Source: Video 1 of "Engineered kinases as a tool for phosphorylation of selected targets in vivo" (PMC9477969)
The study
The authors fuse a kinase domain to a small binder that recognises a fluorescent protein, aiming to direct the kinase to one tagged target in living Drosophila embryos. Here the kinase part is the N-terminal catalytic domain of Rok (N-Rok), the binder is the GFP nanobody vhhGFP4, and the target is the myosin II regulatory light chain Sqh tagged with GFP.

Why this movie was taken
Dorsal closure, in which the lateral epidermis from both sides moves to the dorsal midline over the amnioserosa, depends on actomyosin force and serves as the test. Dorsal views of live embryos, from early dorsal closure. Green: Sqh::GFP. Magenta: mCherry-nls, nuclei of the engrailed stripes where enGal4 drives the constructs. Top left: control, no kinase. Top right: N-Rok::vhhGFP4 with Sqh::GFP. Bottom left: catalytically inactive N-RokDead::vhhGFP4 with Sqh::GFP. Bottom right: N-Rok::vhhGFP4 without Sqh::GFP (magenta only). Confocal projections, one every 10 min, 0 to 300 min; display brightness may have been adjusted. Scale bar 50 µm.

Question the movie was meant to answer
How do Sqh::GFP distribution, the epidermal stripes and dorsal closure compare across the four conditions?

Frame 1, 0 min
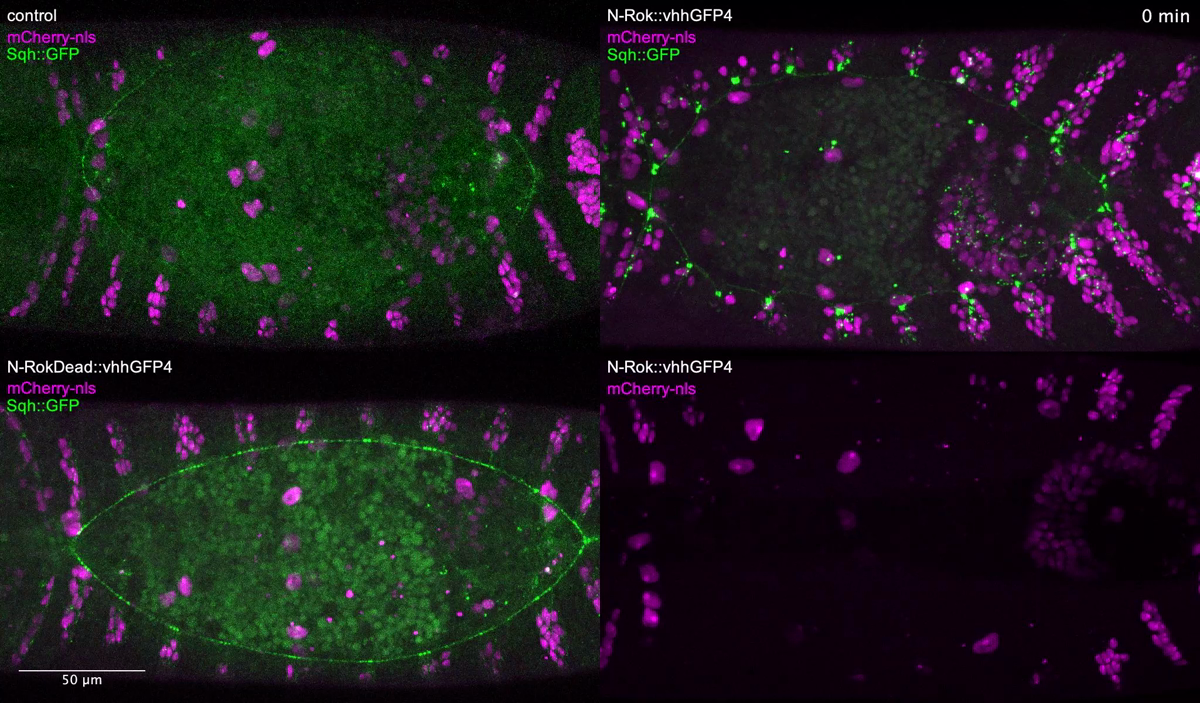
Dorsal closure is under way in all the embryos: two epidermal sheets flank an eye-shaped gap covered by the amnioserosa. In this process, amnioserosa contraction and an actomyosin cable in the epidermal front row draw the sheets together, and filopodia help zip them from the corners. Rok phosphorylates the myosin light chain Sqh, which promotes filament assembly and motor activity. The nanobody should bring N-Rok to Sqh::GFP only in engrailed stripes, leaving neighbouring stripes as internal controls and testing whether locally excessive myosin activation disturbs a shared force system.

The active kinase has already reorganised myosin: Sqh::GFP forms bright clumps within the mCherry-marked stripes, many at the leading edge, joined by a thin cable through unmarked cells. With N-RokDead, the cable is continuous and evenly curved, so binding alone does not cause clumping; this points to catalysis. The control also has a fine, faint cable, although display brightness may differ. Without Sqh::GFP, only nuclei report, so myosin and the exact margin cannot be judged.

Large scattered nuclei inside the opening are probably amnioserosa cells expressing the driver, and the dimmer posterior cluster is probably hindgut. The granular signal beneath the amnioserosa may be largely yolk autofluorescence. Closure rates cannot yet be compared.

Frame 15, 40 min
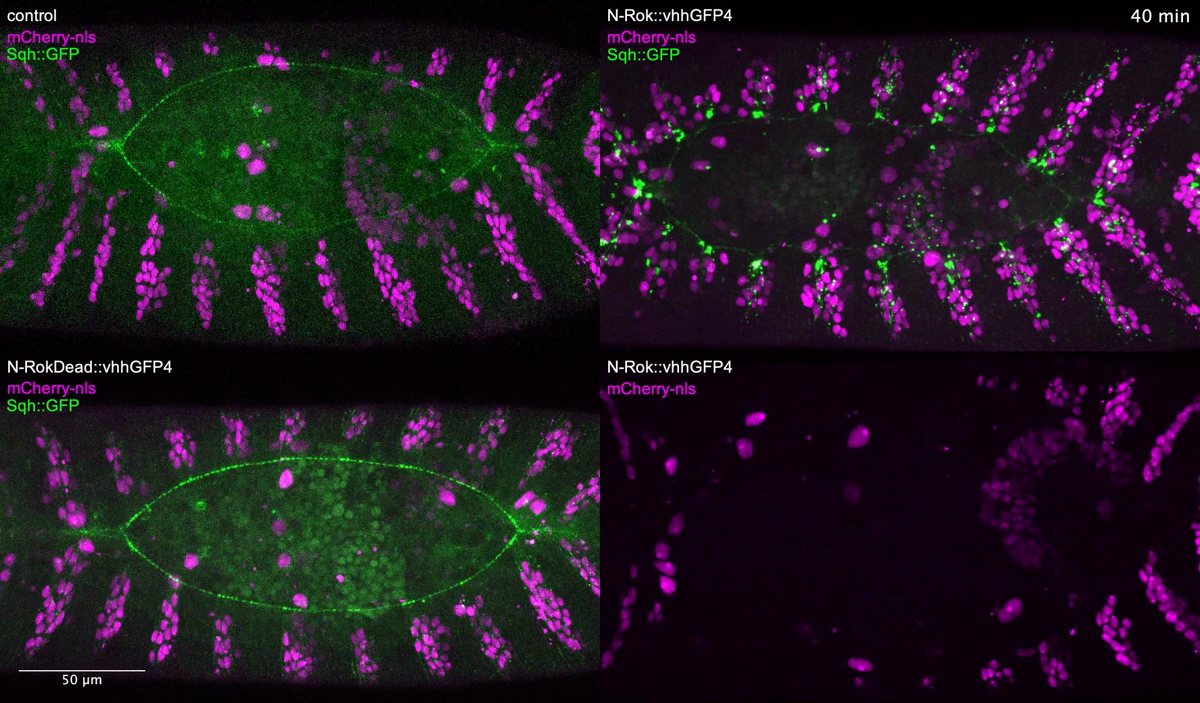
Closure advances despite the active kinase. In the N-Rok and N-RokDead embryos with Sqh::GFP, the epidermal sheets narrow the opening by about a third, so clumped myosin has not stopped their advance. The amnioserosa, mostly free of the driver, probably supplies much of the pull, helped by the unmarked epidermis.

The difference lies in the margin and ends. Control and N-RokDead embryos draw their canthi inward, leaving Sqh::GFP along a new midline seam, and their cables stay smooth. The N-Rok opening shortens less, its anterior end stays blunt, and its margin is scalloped, with clumps at stripe tips linked by a faint cable. Uneven tension could hinder zipping, though one embryo per condition cannot establish this.

Clumps persist in the stripes, and similar foci beside marked amnioserosa and probable hindgut nuclei suggest a cell-autonomous effect. Without Sqh::GFP, stripes edge inward slightly, but this embryo's opening still looks wide, perhaps because it started younger.

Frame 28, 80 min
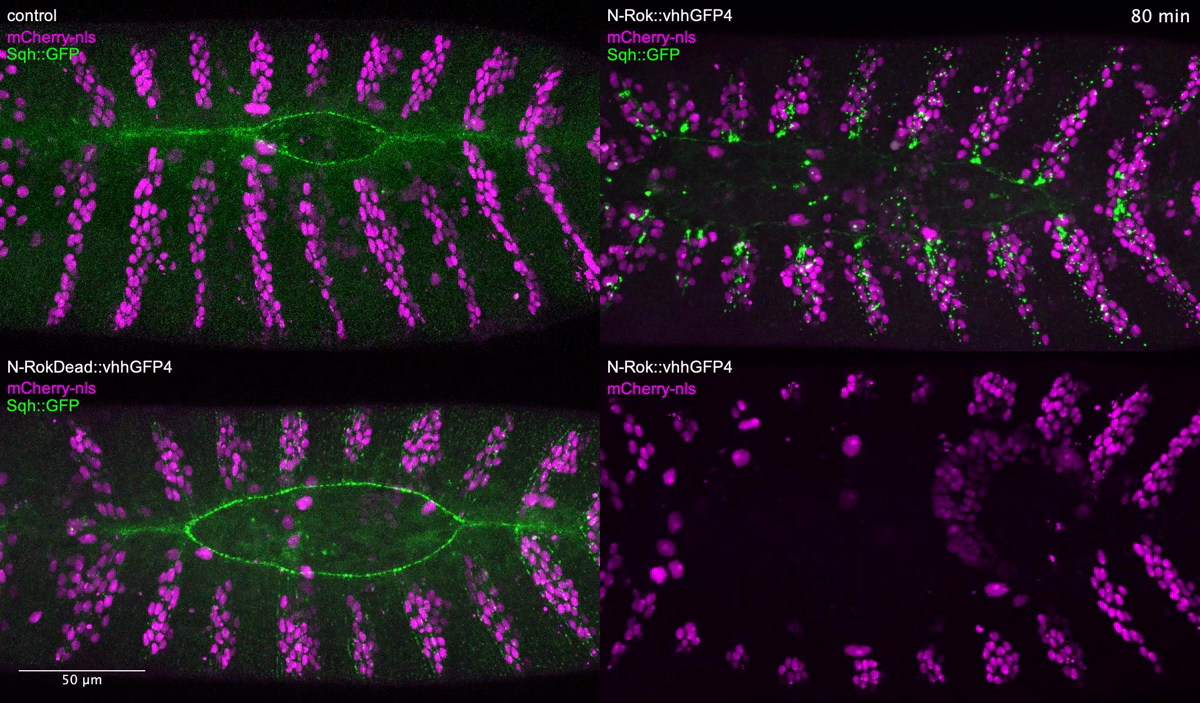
The control is now in rapid zippering: both canthi have run inward along a lengthening Sqh::GFP midline seam, cutting the opening from about 150 to 50 µm long, while matching engrailed stripes line up across it. The amnioserosa has shrunk with the gap, and its marked nuclei have largely left the surface, probably as cells contract and internalise.

N-RokDead also zips at both ends but has closed less. Its stripes hold fine Sqh::GFP puncta and short lines and are about 30% brighter than the epidermis between them, while control stripes show no such difference. This is probably the nanobody itself: an embryo from the same study expressing nanobody alone has similarly brightened, punctate stripes, so binding concentrates Sqh::GFP without making large clumps.

With active N-Rok, the flanks still approach, but the opening hardly shortens, leaving a long, ragged slit without a clear anterior seam. Pulling therefore continues while zippering lags, probably because myosin clumps at stripe tips interrupt the cable or misalign the two margins. Clumps persist, and smaller foci extend laterally within stripes.

Without Sqh::GFP, orderly stripes move inward around a wide gap, supporting a younger starting stage.

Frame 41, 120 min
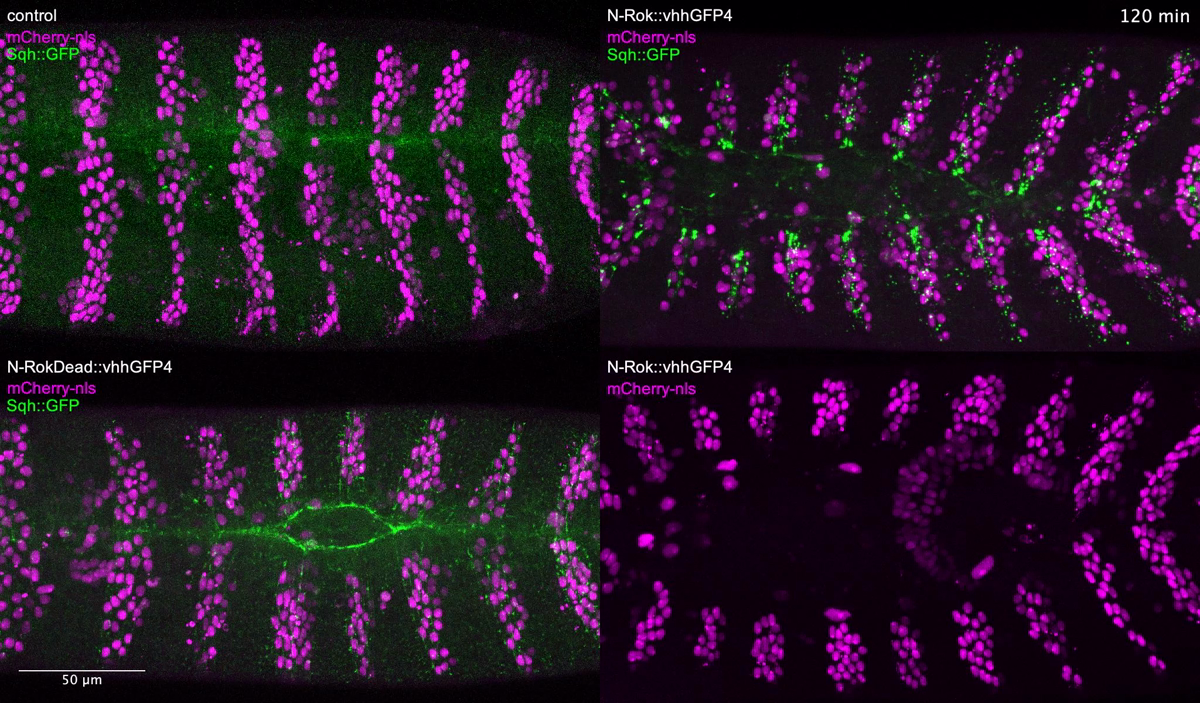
The control completes closure: within about 20 min the last 50 µm of opening zips shut, and matching engrailed stripes then run almost continuously across the midline. By 120 min the Sqh::GFP seam has faded from its anterior part, which fused earlier, but stays visible where the margins met last. Loss in the order of fusion fits a cable that disassembles once its tension is no longer needed, better than bleaching or a change of focus.

N-RokDead keeps zipping from both ends, shortening its opening from roughly 110 to 45 µm, so it now resembles the control at 80 min. It trails the control but follows the same course. Sqh::GFP puncta and short lines persist in its stripes, so binding may not be entirely neutral.

With active N-Rok, the slit narrows and the posterior canthus creeps forward, but the anterior end remains open, with amnioserosa still filling it and stripe tips about 35 µm apart there. Myosin clumps persist. Zippering is therefore slowed rather than abolished, while some pulling continues.

Without Sqh::GFP, orderly stripes move substantially inward from both flanks, so N-Rok expression alone does not prevent advance.

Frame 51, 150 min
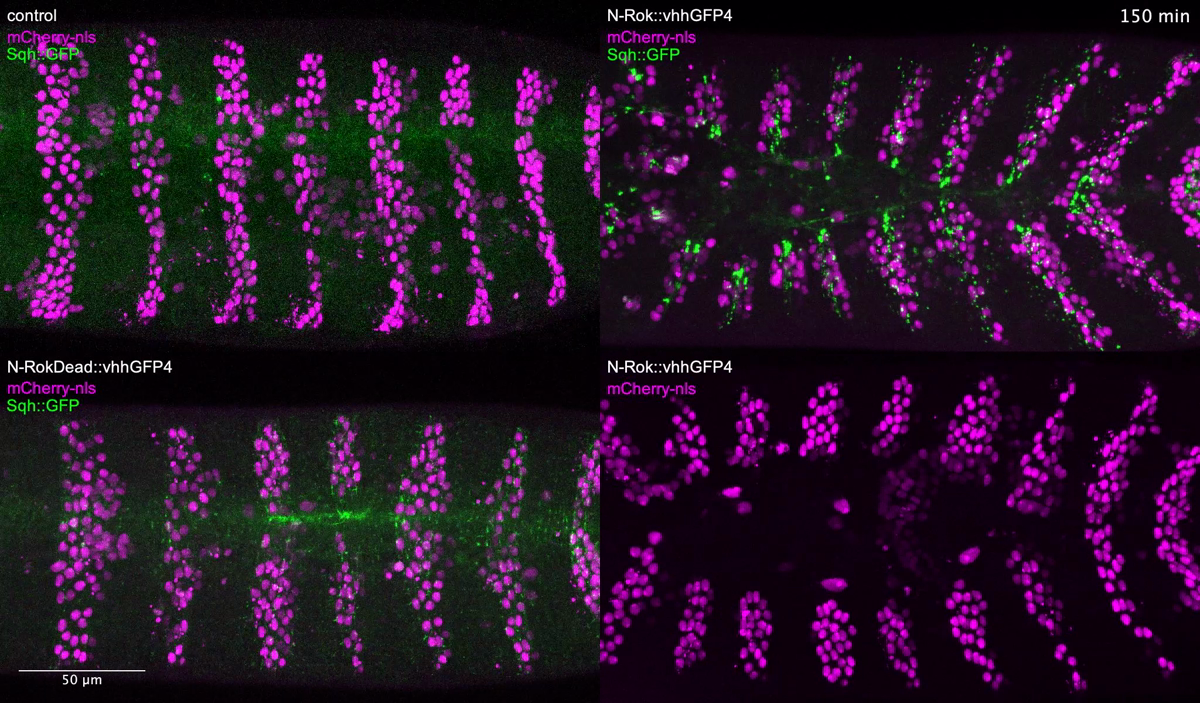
The active-kinase embryo starts to come apart anteriorly. Its amnioserosa, a Sqh::GFP haze that filled the slit at 120 min, withdraws toward the posterior and leaves a dark gap with scattered rounded cells, while the clump-bearing stripe tips beside it spread from about 35 to 46 µm apart. The amnioserosa has probably detached from the anterior margin, freeing the flanks to recoil. Mutants that lose this attachment show such detachment and epidermal retraction (PMC10803605). Contracting stripes may also pull the margin laterally, as induced contraction of the lateral epidermis can (PMC9148979). Further back closure continues, and opposing tips almost meet.

N-RokDead completes closure: its last 45 µm or so collapses between 120 and 140 min, leaving one Sqh::GFP seam. The control needed about 20 min for a similar distance, so the inactive kinase has not noticeably slowed this phase; the lag of some 40 min arose earlier, or from starting stage. Myosin stays bright in the newest seam but has faded along the older, more anterior part. In the control, the last of the seam also fades.

Without Sqh::GFP, facing stripes approach considerably and join posteriorly, in good order. N-Rok lacking its target therefore permits advance and probably zippering, although the margin itself is unseen.

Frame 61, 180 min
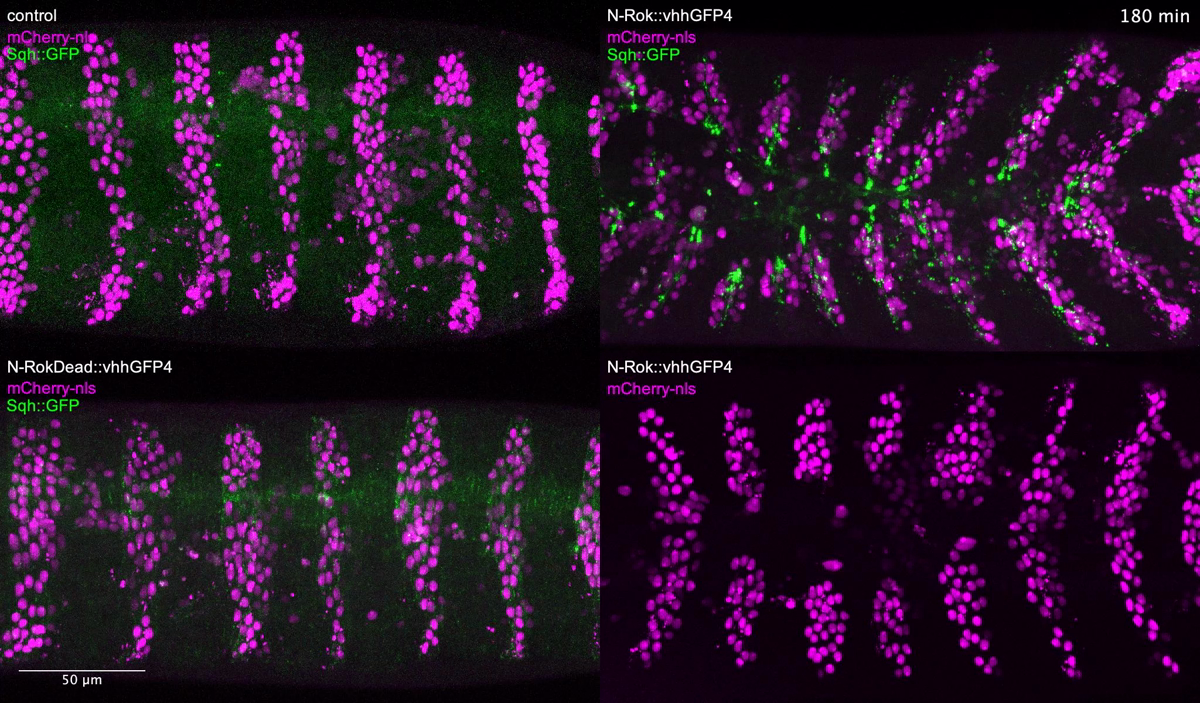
The active-kinase embryo closes posteriorly while its anterior gap stays open. The amnioserosa remnant withdraws another 15 µm or so toward the posterior, gathering between the mid-slit stripes, where clump-bearing tips now meet. The anterior flanks, bordered by clumps and a thin myosin line, stop spreading and come back slightly, from about 46 to 42 µm apart. The detached amnioserosa probably still contracts and pulls where it remains attached, but can no longer draw in the anterior flanks. Clumps persist even where tips touch, so targeted myosin probably stays assembled rather than being released after contact.

Without Sqh::GFP, the most anterior facing stripes join in register, while posterior stripes continue to meet. The remaining opening, seen as separated middle stripes, shrinks from both ends and narrows, and fewer amnioserosa nuclei remain at its surface.

In N-RokDead, the last seam loses most of its myosin within about 30 min, leaving short spots where stripes cross the midline and largely repeating the control's loss after fusion. In both closed embryos, anterior stripes shift toward the head and their spacing widens slightly, probably because head involution stretches the dorsal epidermis, although whole-embryo movement could contribute.

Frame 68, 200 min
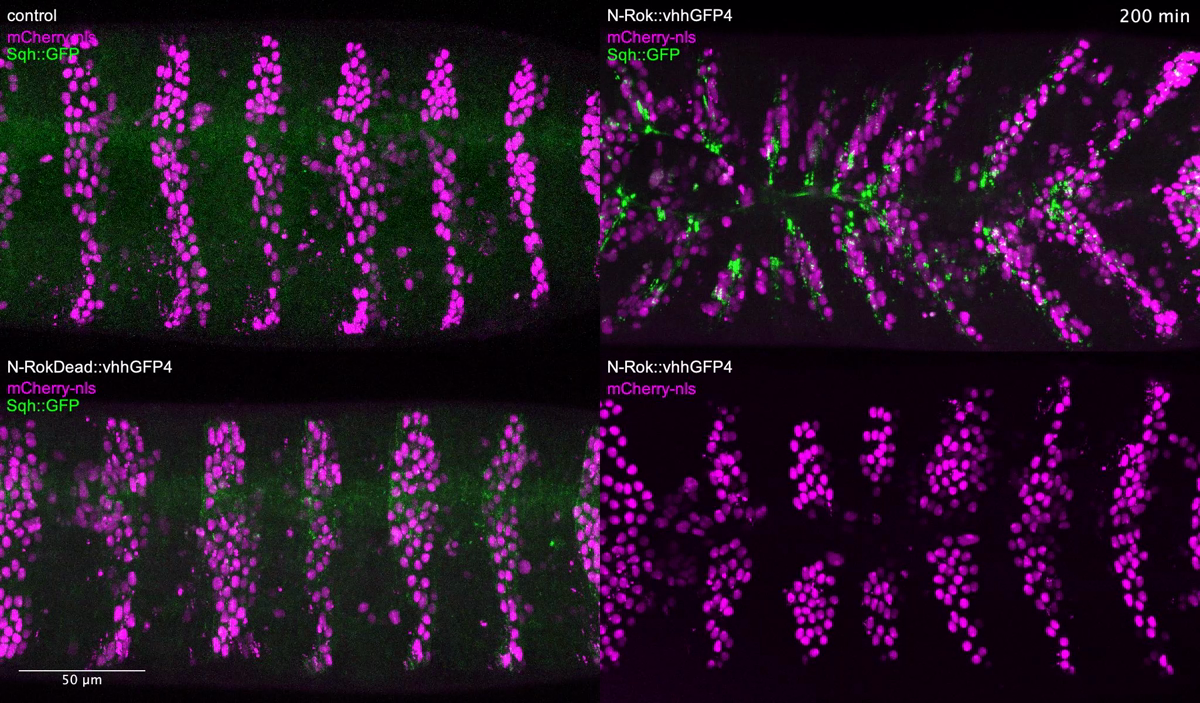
The active-kinase embryo now joins the middle of its slit and begins to draw in the anterior gap. The last amnioserosa haze disappears as Sqh::GFP brightens into a short midline seam where clump-bearing margins meet, so a cable-like structure can still form between clumps. Anterior stripe tips approach from about 42 to 30 µm, and thin myosin lines link their clumps around the gap. With no amnioserosa visible there to pull, the margin's own contraction probably draws it in, much as a purse string closes a wound.

The stripes meeting at the seam crowd together and many of their nuclei look elongated, while more posterior stripes slant steeply toward the midline. This puckering suggests that excess myosin pulls along the margin as well as across it. Head tissues may also pull on the anterior flanks.

Without Sqh::GFP, the remaining middle gap shrinks: one pair of facing stripes goes from roughly 42 to 23 µm apart and the next from about 44 to 37 µm. They stay in register, and few amnioserosa nuclei remain visible. N-Rok lacking its target therefore still permits orderly closure. Its most anterior stripe shifts headward, as in the closed embryos, consistent with head involution.

Control and N-RokDead remain closed, and N-RokDead's last seam spots fade.

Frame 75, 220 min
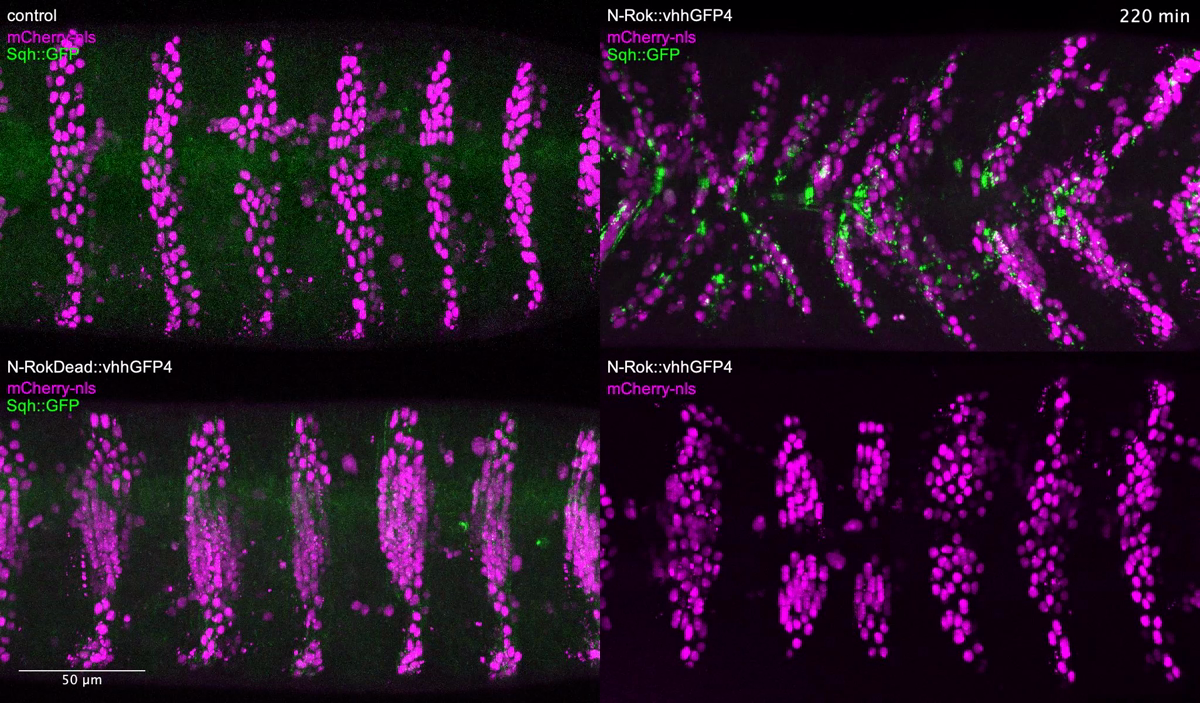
The closed N-RokDead embryo has probably begun to move by muscle contraction. Nuclei across its dorsal stripes abruptly become streaked and repeated, having been round 10 min earlier, while lateral ends of the stripes stay crisp; movement during the z-stack explains this better than real cell elongation. First movements normally begin 14-16 h after egg laying (PMC11175612), which suits embryos past closure. Similar streaks in the two middle stripes of the embryo without Sqh::GFP, and in some active-kinase stripes, suggest movement there too, so elongated nuclei alone are weak evidence of tension.

Displacement is stronger evidence. With active N-Rok, the anterior stripe tips approach from about 30 to 18 µm, so the anterior gap keeps closing. Tips of stripes along the short seam shift 15 µm or so toward the head, whereas the chevrons behind hardly move, so the tissue in between lengthens. Contraction around the gap or head involution could drag them forward. Clumps persist, though the short seam dims.

Without Sqh::GFP, the middle gap shrinks clearly, from about 23 to 13 µm in one pair of stripes and 37 to 23 µm in the next. In the control, marked nuclei spread sideways near one stripe's midline, perhaps deeper tissue coming into view.

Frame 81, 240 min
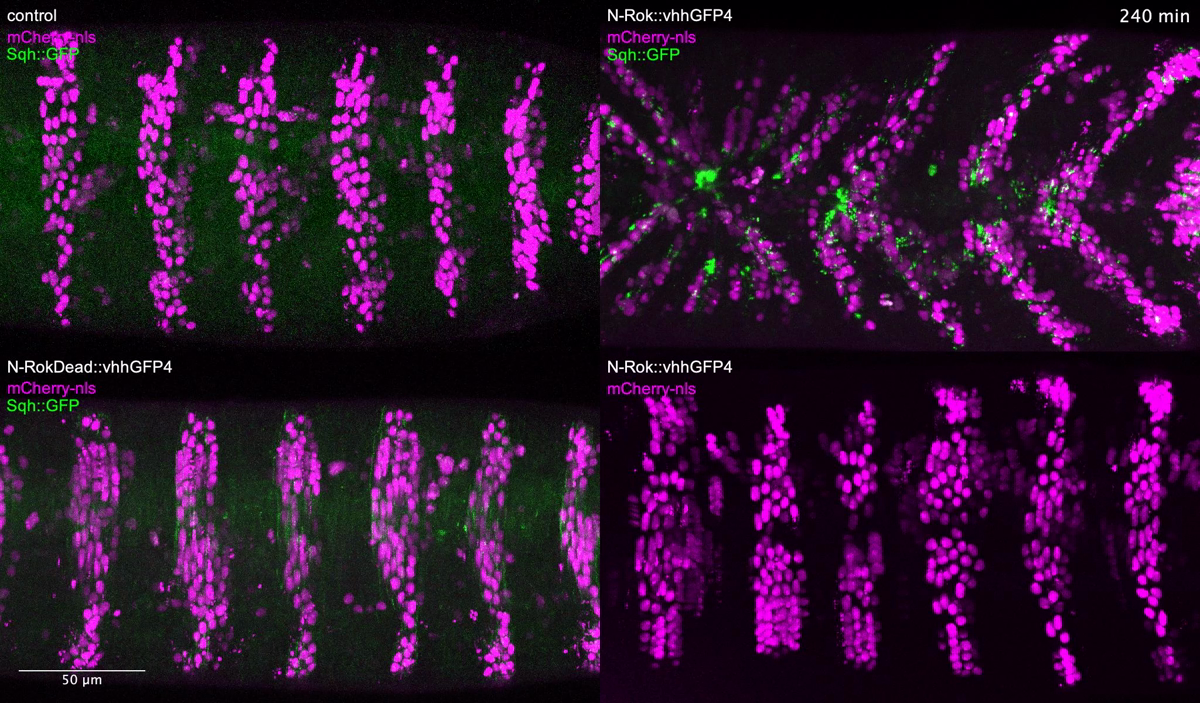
The active-kinase embryo now gathers its anterior dorsal epidermis into a pucker. Several Sqh::GFP clumps strung along the anterior margins come together within 20 min into one bright focus about 10 µm wide, with stripes radiating from it like spokes, and the dark gap between the flanks is no longer visible. Overactive myosin in neighbouring stripes is probably pulling the margins lengthwise into a purse-string knot, instead of letting each stripe meet its partner. This could shut the gap that the amnioserosa left, as wounds in epithelia close, but at the cost of segment matching. Drag from head involution could also bunch this tissue. Neither nuclei nor myosin can show that the hole has sealed.

Without Sqh::GFP, the middle gap shrinks further, from about 13 to 6 µm in one pair of stripes and from 23 to roughly 12 µm in the next, mostly after 230 min. Facing stripes stay in register, so the untargeted kinase permits near-complete, orderly closure.

Streaked nuclei appear transiently in the control at 230 min, and in N-RokDead disappear then partly return. This intermittency supports muscle twitching over lasting cell stretch.

